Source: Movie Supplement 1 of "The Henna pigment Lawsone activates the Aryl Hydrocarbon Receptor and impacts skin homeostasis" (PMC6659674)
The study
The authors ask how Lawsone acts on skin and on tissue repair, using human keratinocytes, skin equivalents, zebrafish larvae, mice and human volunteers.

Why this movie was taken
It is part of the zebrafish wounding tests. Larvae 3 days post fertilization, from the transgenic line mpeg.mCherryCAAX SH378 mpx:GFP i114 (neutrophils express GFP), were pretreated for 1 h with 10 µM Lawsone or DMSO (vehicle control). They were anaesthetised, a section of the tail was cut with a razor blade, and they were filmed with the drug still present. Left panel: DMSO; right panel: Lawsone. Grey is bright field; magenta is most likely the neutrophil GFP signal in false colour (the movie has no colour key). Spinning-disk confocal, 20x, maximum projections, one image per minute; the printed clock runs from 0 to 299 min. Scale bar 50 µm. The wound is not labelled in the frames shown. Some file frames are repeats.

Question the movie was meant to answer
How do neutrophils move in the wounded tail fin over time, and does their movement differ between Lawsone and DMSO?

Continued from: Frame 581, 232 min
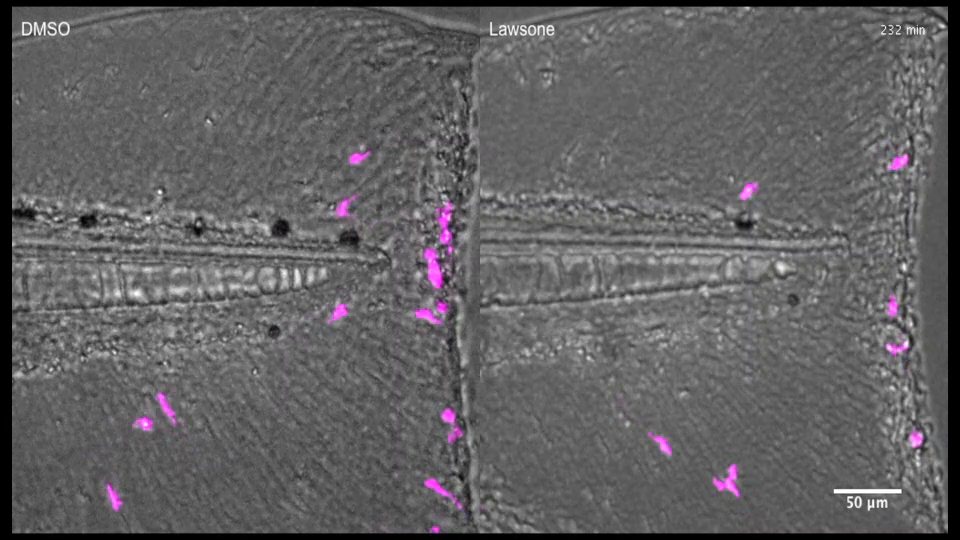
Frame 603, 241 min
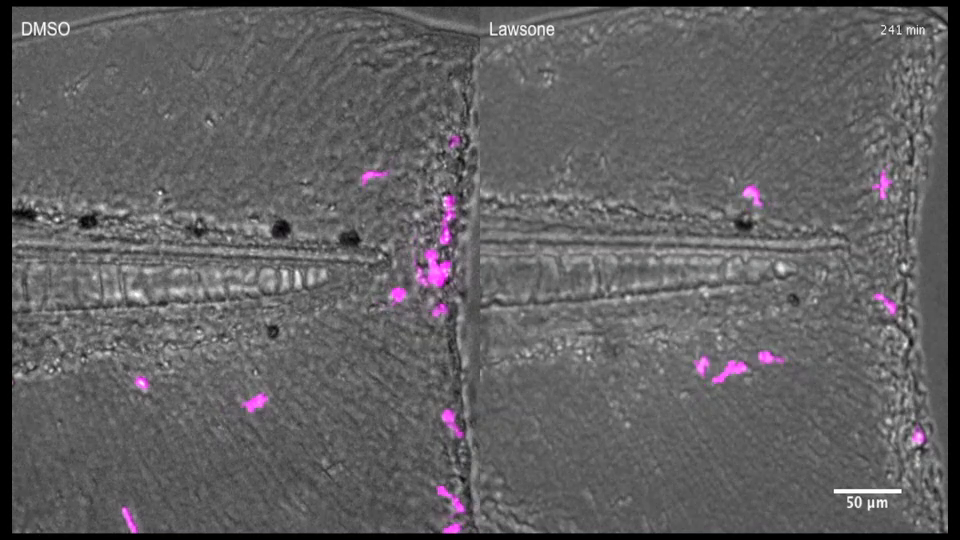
The two wounds move in opposite directions: the DMSO cut recovers an emigrant while the Lawsone cut loses an occupant. In the DMSO larva, the lower of the two dorsal emigrants turns round after about 235 min and rejoins the notochord-level core, so this withdrawal was again exploratory. Its companion only loops nearby. The axis neutrophil meets the ventralmost cluster cell by 235 min; one then enters the core and the other lingers beside the notochord tip, though contact obscures which. A faint cell appears at the dorsal wound, and in the fin one of the met pair runs posteriorly at about 9 µm/min.

In the Lawsone larva, a mid-ventral wound cell detaches and crawls apparently some 95 µm anteriorly, pausing midway, while the fin pair climbs dorsally at about 9 µm/min, overlaps and separates. All three end near the ventral axis, perhaps drawn by a local cue or one another. The dorsal wound cell also slips inward. This weakens the last note's suggestion of stronger retention.

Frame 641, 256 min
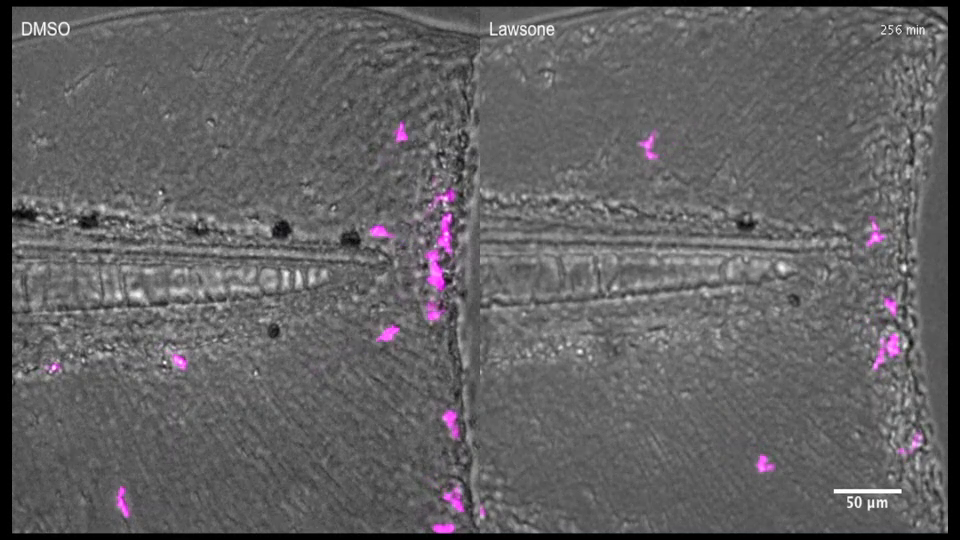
The Lawsone wound refills, reaching about five neutrophils at or beside the cut, the most noted so far. The three cells gathered by the ventral axis disperse: one runs posteriorly at about 11 µm/min to the wound by about 251 min, another follows the axis edge below the notochord tip at about 8 µm/min and arrives a few minutes later, and the third turns away into the ventral fin. One arrival may be the cell that had detached earlier, so the previous loss was probably part of exchange between cut and fin. The dorsal wound cell again detours to the notochord tip and returns toward the margin, while the dorsal-fin cell crawls farther away.

In the DMSO larva, the notochord-level core remains larger and absorbs the cell lingering beside it. A mid-fin neutrophil climbs toward the core, quickening at the end, whereas the faint dorsal cell leaves its site. A newcomer enters along the ventral axis. Late homing therefore persists in both larvae; the clearest contrast remains accumulated cell number.

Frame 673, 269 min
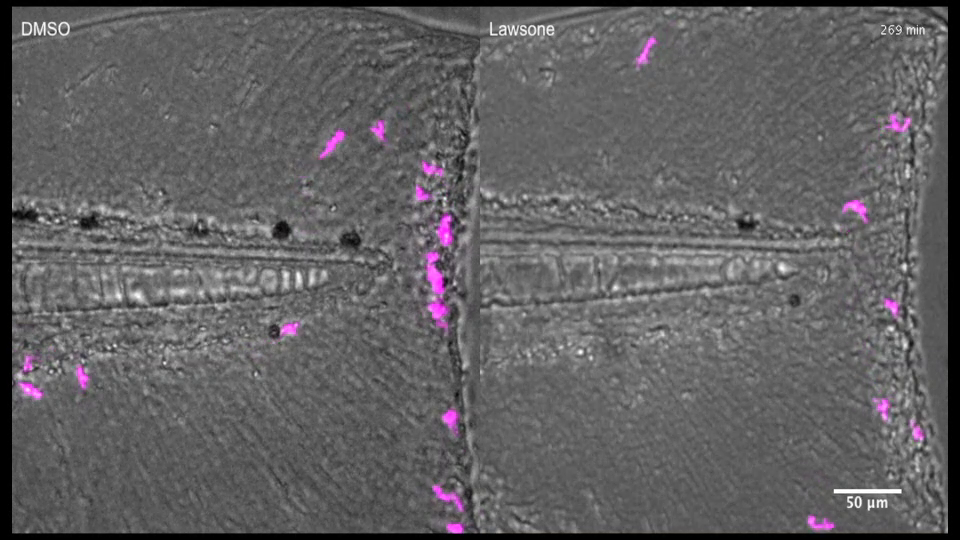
The DMSO wound is leaking neutrophils from its dorsal end while its notochord-level core holds, and the Lawsone wound spreads its few cells along the cut. In the DMSO larva, the cell just anterior to the core crawls about 55 µm along the dorsal axis edge until about 264 min, then turns up into the dorsal fin at about 12 µm/min, the clearest reverse migration yet here. Another touches the dorsal margin by 261 min and retreats, and two neutrophils edge away from the core's dorsal tip. These exits suggest weaker attraction there, though earlier emigrants returned. Supply continues: the mid-fin cell joins the core by 261 min and an axis cell follows the shared route at about 7 µm/min, while a fin cell climbs to the axis instead of homing.

In the Lawsone larva, the dorsal wound cell moves some 80 µm dorsally to the margin. The mid-ventral pair overlap, then part after 262 min: one runs to the notochord tip at about 13 µm/min, the other settles ventrally. One rounded cell stays put, so retention still varies between cells, while motility remains intact.

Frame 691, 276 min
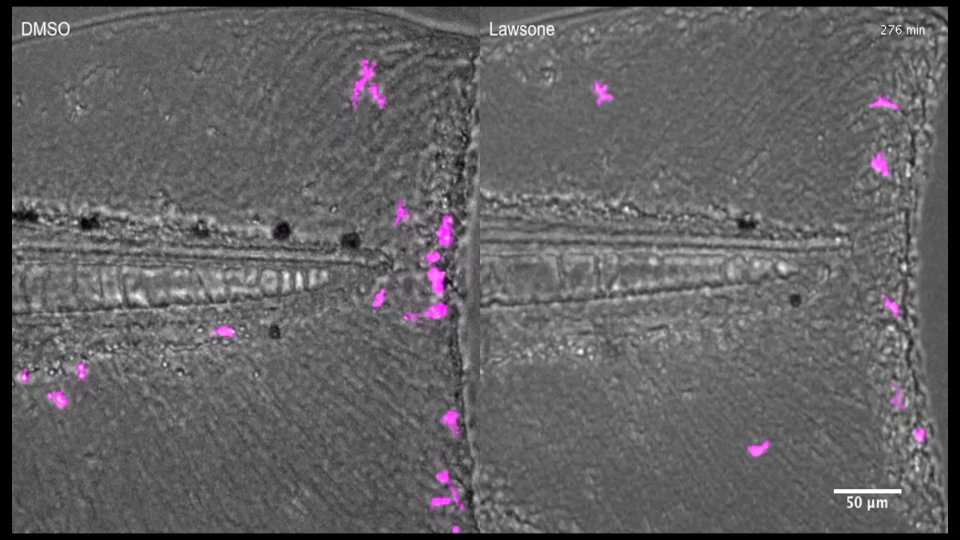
The DMSO larva's dorsal emigrants now respond to one another, or to a shared fin cue, instead of returning to the cut. One of the two neutrophils edging from the core's dorsal tip crawls about 65 µm at roughly 9 µm/min to join the two already in the dorsal fin. By about 273 min the three form a touching chain, which tightens and shifts farther dorsally. In other zebrafish wounds, neutrophil-derived leukotriene B4 can gather cells this way; contact here could also be incidental. The other edge cell lingers near the core. Supply continues: one axis neutrophil reaches the notochord tip at about 10 µm/min, and the core's ventral cell extends a protrusion toward it. A newcomer follows the ventral axis at roughly 20 µm/min, the fastest run noted, so late cells remain highly motile.

In the Lawsone larva, the notochord-tip cell returns to the dorsal wound and two ventral margin cells apparently exchange places, one ending dim. Occupancy stays near five, while a ventral-fin neutrophil runs away from the cut at about 10 µm/min.

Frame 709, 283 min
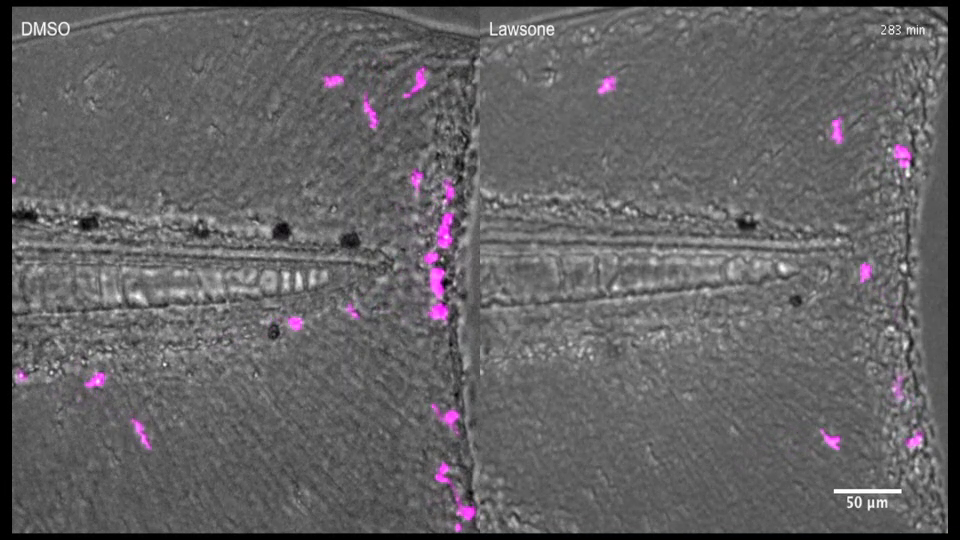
The DMSO larva's dorsal emigrants scatter again: their chain stays compact until about 278 min, then splits into three separate neutrophils by 283 min, one of them closer to the cut. The gathering was transient, which weakens the idea of sustained attraction between them, though a brief relayed signal remains possible.

The axis neutrophil at the notochord tip crosses to the wound and reaches the core's dorsal end at about 13 µm/min. It passes nearer core cells, so local cues or available space probably set where arrivals settle. The ventral "protrusion" noted last time now looks like a small, dim cell (or fragment) that detaches and crawls about 45 µm anteriorly. The fast axis newcomer stalls beside a pigment cell, then advances. Arrival and exit thus continue together.

In the Lawsone larva, the longest-held wound neutrophil finally leaves: the cell that had kept its place for about 100 min elongates after 276 min and slips some 35 µm inward toward the notochord tip, so even lasting retention is reversible. The dorsalmost wound cell retreats some 40 µm while its neighbour enters the margin, and the fin cell that had run away reverses toward the cut at about 8 µm/min, so homing persists.

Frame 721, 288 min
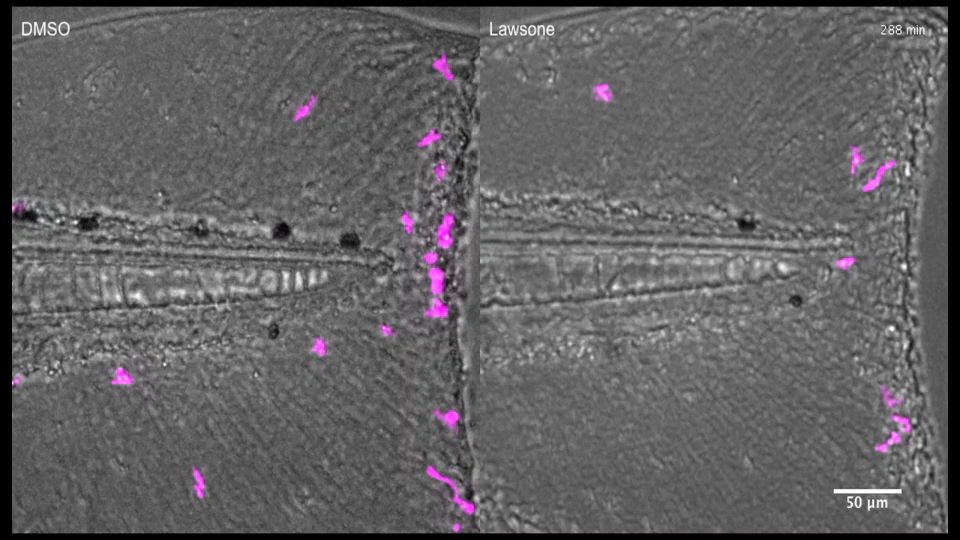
The DMSO wound now recovers two of its three dorsal emigrants, so most of that withdrawal was again exploratory and the dorsal cut still attracts cells. One neutrophil reaches the dorsal wound corner within about 2 minutes and stays there; another crawls to the margin's inner edge at roughly 10 µm/min, while the third keeps moving away anteriorly. The core's dorsalmost cell detaches, touches the nearby edge cell, and the pair then part, one dorsally and one anteriorly, though contact hides which is which. The rest of the core holds. The small dim body reverses back toward the cut, so it is more likely a motile cell than debris. A ventral fin cell also runs posteriorly at about 11 µm/min, and a ventral margin cell stretches out to its neighbour at the corner.

In the Lawsone larva, the returning fin cell reaches the ventral wound at about 8 µm/min and gathers with the two cells there. Meanwhile, the dorsal margin cell and the notochord-level cell both slip inward, so homing and weak retention still coexist.

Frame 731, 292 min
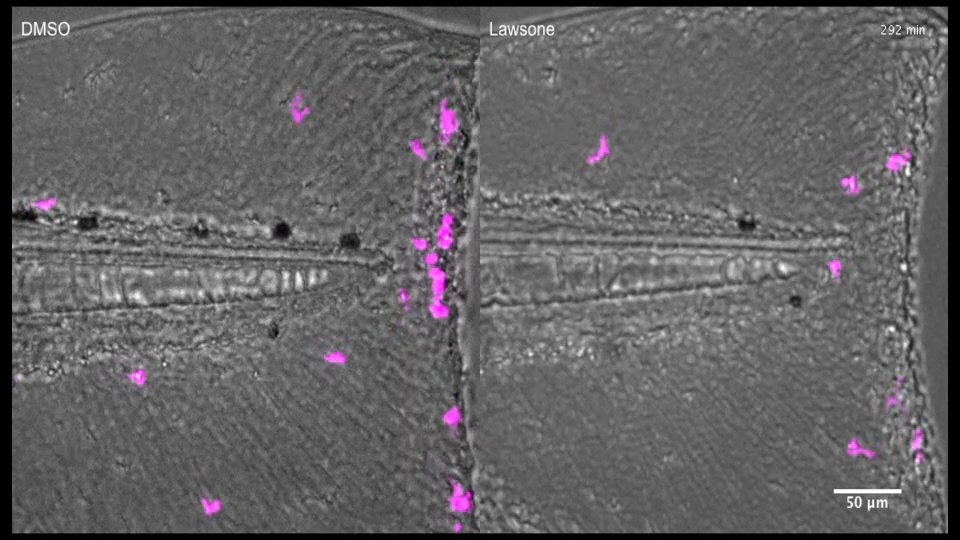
The wounds mainly reshuffle cells along the cut, with little net gain or loss. In the DMSO larva, the dorsal-corner neutrophil stretches ventrally along the margin at about 8-10 µm/min and merges with the recently returned emigrant, while their neighbour drifts anteriorly. Whether mutual attraction or a common margin cue draws them together is unclear. The core barely moves and regains the edge cell at its side, so local retention again outweighs that excursion. At the ventral corner, the stretched cell retracts its tail and rounds up against its neighbour. The small dim body, now thin, crawls toward the core's level at about 7 µm/min. Supply persists, as a neutrophil enters along the dorsal axis, but the ventral axis cells advance slowly, at about 3-4 µm/min.

In the Lawsone larva, the ventral trio disperses: one cell follows the margin ventrally, one backs into the fin and one dims, perhaps by changing depth. One dorsal cell re-enters the margin while its neighbour slips away. The dorsal-fin cell crawls toward the axis at about 11 µm/min, so motility is intact but retention remains loose.

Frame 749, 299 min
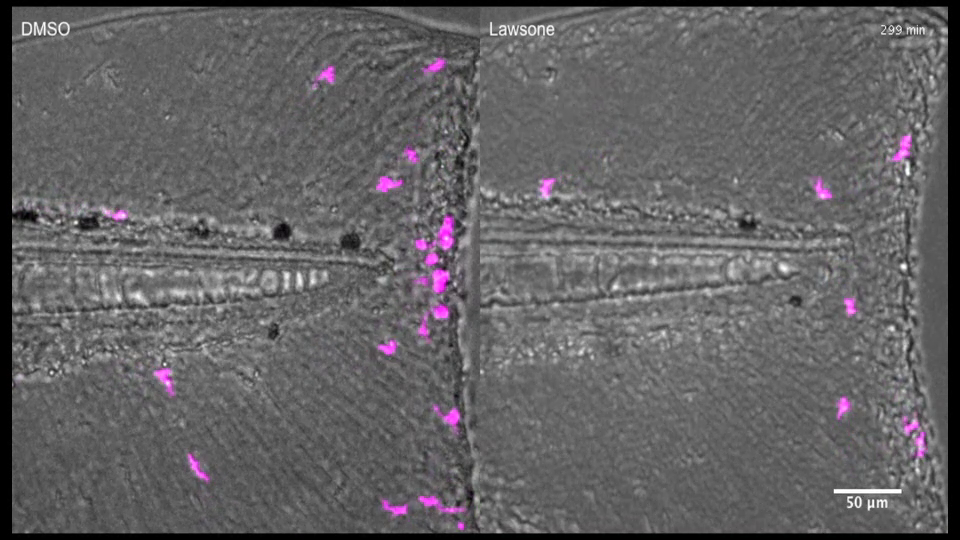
The two wounds end the recording still exchanging cells with the fin, and retention is firmest in the DMSO larva's notochord-level core. That core keeps its rounded neutrophils and the dim body rejoins its edge, while a thin cell or extension emerges ventrally toward a fin neutrophil approaching at about 6 µm/min. Elsewhere the DMSO cut is leaky: the merged dorsal pair parts by 294 min, one cell climbing the margin and the other apparently crawling about 60 µm anteriorly, past the neighbour that briefly met it. The ventral corner group also unravels, one cell heading into the fin at about 7 µm/min, so contact does not hold cells together.

In the Lawsone larva, the dimmed neutrophil was still present; it joins its neighbour at the ventral margin. The dorsal cell steps inward and returns, but two others drift away. Motility and homing thus survive Lawsone here, with fewer cells accumulated, though one fish per treatment cannot establish a drug effect.

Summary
The cut tail fin acts as a source of attraction. Neutrophils enter along the tail axis and ventral fin, crawl to the margin, and then stay, patrol or leave. In the DMSO larva, seven neutrophils were present at 0 min, and the first ran to the ventral cut by 13 min. A mid-fin cell founded a cluster at notochord level by about 40 min; cells following the ventral axis joined it from 57-60 min. The cluster persisted to the end, while cells at its dorsal and ventral ends kept leaving, returning or moving along the cut. Visible cells rose to about nine at 95 min and roughly twenty at 299 min.

The Lawsone larva began with one neutrophil, which reached the cut by about 35 min. A second wave entered at 84–95 min, and its cells reached the wound from about 157 min. About seven cells were visible at 214, 269 and 299 min. Occupancy at or beside the cut peaked near five at 256–276 min, then loosened to about three at the margin. No comparable core formed.

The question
Partly answered. In both larvae, neutrophils mixed directed runs, pauses, wandering and reversals. Fin cells moved at a median of about 7 µm/min in DMSO and 7.6 µm/min in Lawsone, so Lawsone abolished neither motility nor homing here. The difference lies in number and accumulation: fewer cells entered the Lawsone field, later, and no dense core formed (compare 95, 214 and 299 min). One Lawsone cell held its place for about 100 min (173–276 min), and many DMSO cells left, so weaker retention is possible but unproven. The unequal start at 0 min (seven versus one) confounds the comparison and could reflect pretreatment, fish variation or a delay after cutting. With one fish per treatment, no drug effect can be established.

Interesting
1. The DMSO core formed just beyond the notochord tip around an early arrival that stopped there, and late recruits bypassed nearer wound to join it (221, 283 min). This resembles the neutrophil swarms around rounded pioneer cells in other zebrafish tail wounds (PMC8298094), which leukotriene B4 helps to sustain (PMC7372224). The clustering is clear; the cause here is a guess. Test by blocking leukotriene B4 receptors and by placing equal wounds away from the notochord.

2. Withdrawal was often temporary: the Lawsone cell left after 112 min and returned by 136 min, and two DMSO dorsal emigrants returned by 288 min. Leaving the margin may thus be exploration rather than resolution; repeated shuttling before final departure is known from other zebrafish wounds (PMC3401556). I am fairly confident, despite overlaps. Test with photoconverted neutrophils, scoring dwell and return times in many fish.

3. Two rounded neutrophils lost their label within a single minute: the stationary DMSO cell by the notochord tip (133 min) and a Lawsone wound cell (170 min), whose place another neutrophil took within three minutes. Sudden lysis is likelier than crawling away, but unproven. DMSO recruits kept using the ventral-axis route after the first loss (151–163, 232 and 276 min), so that cell was not needed to guide them. Test with dyes for membrane rupture and extracellular DNA.

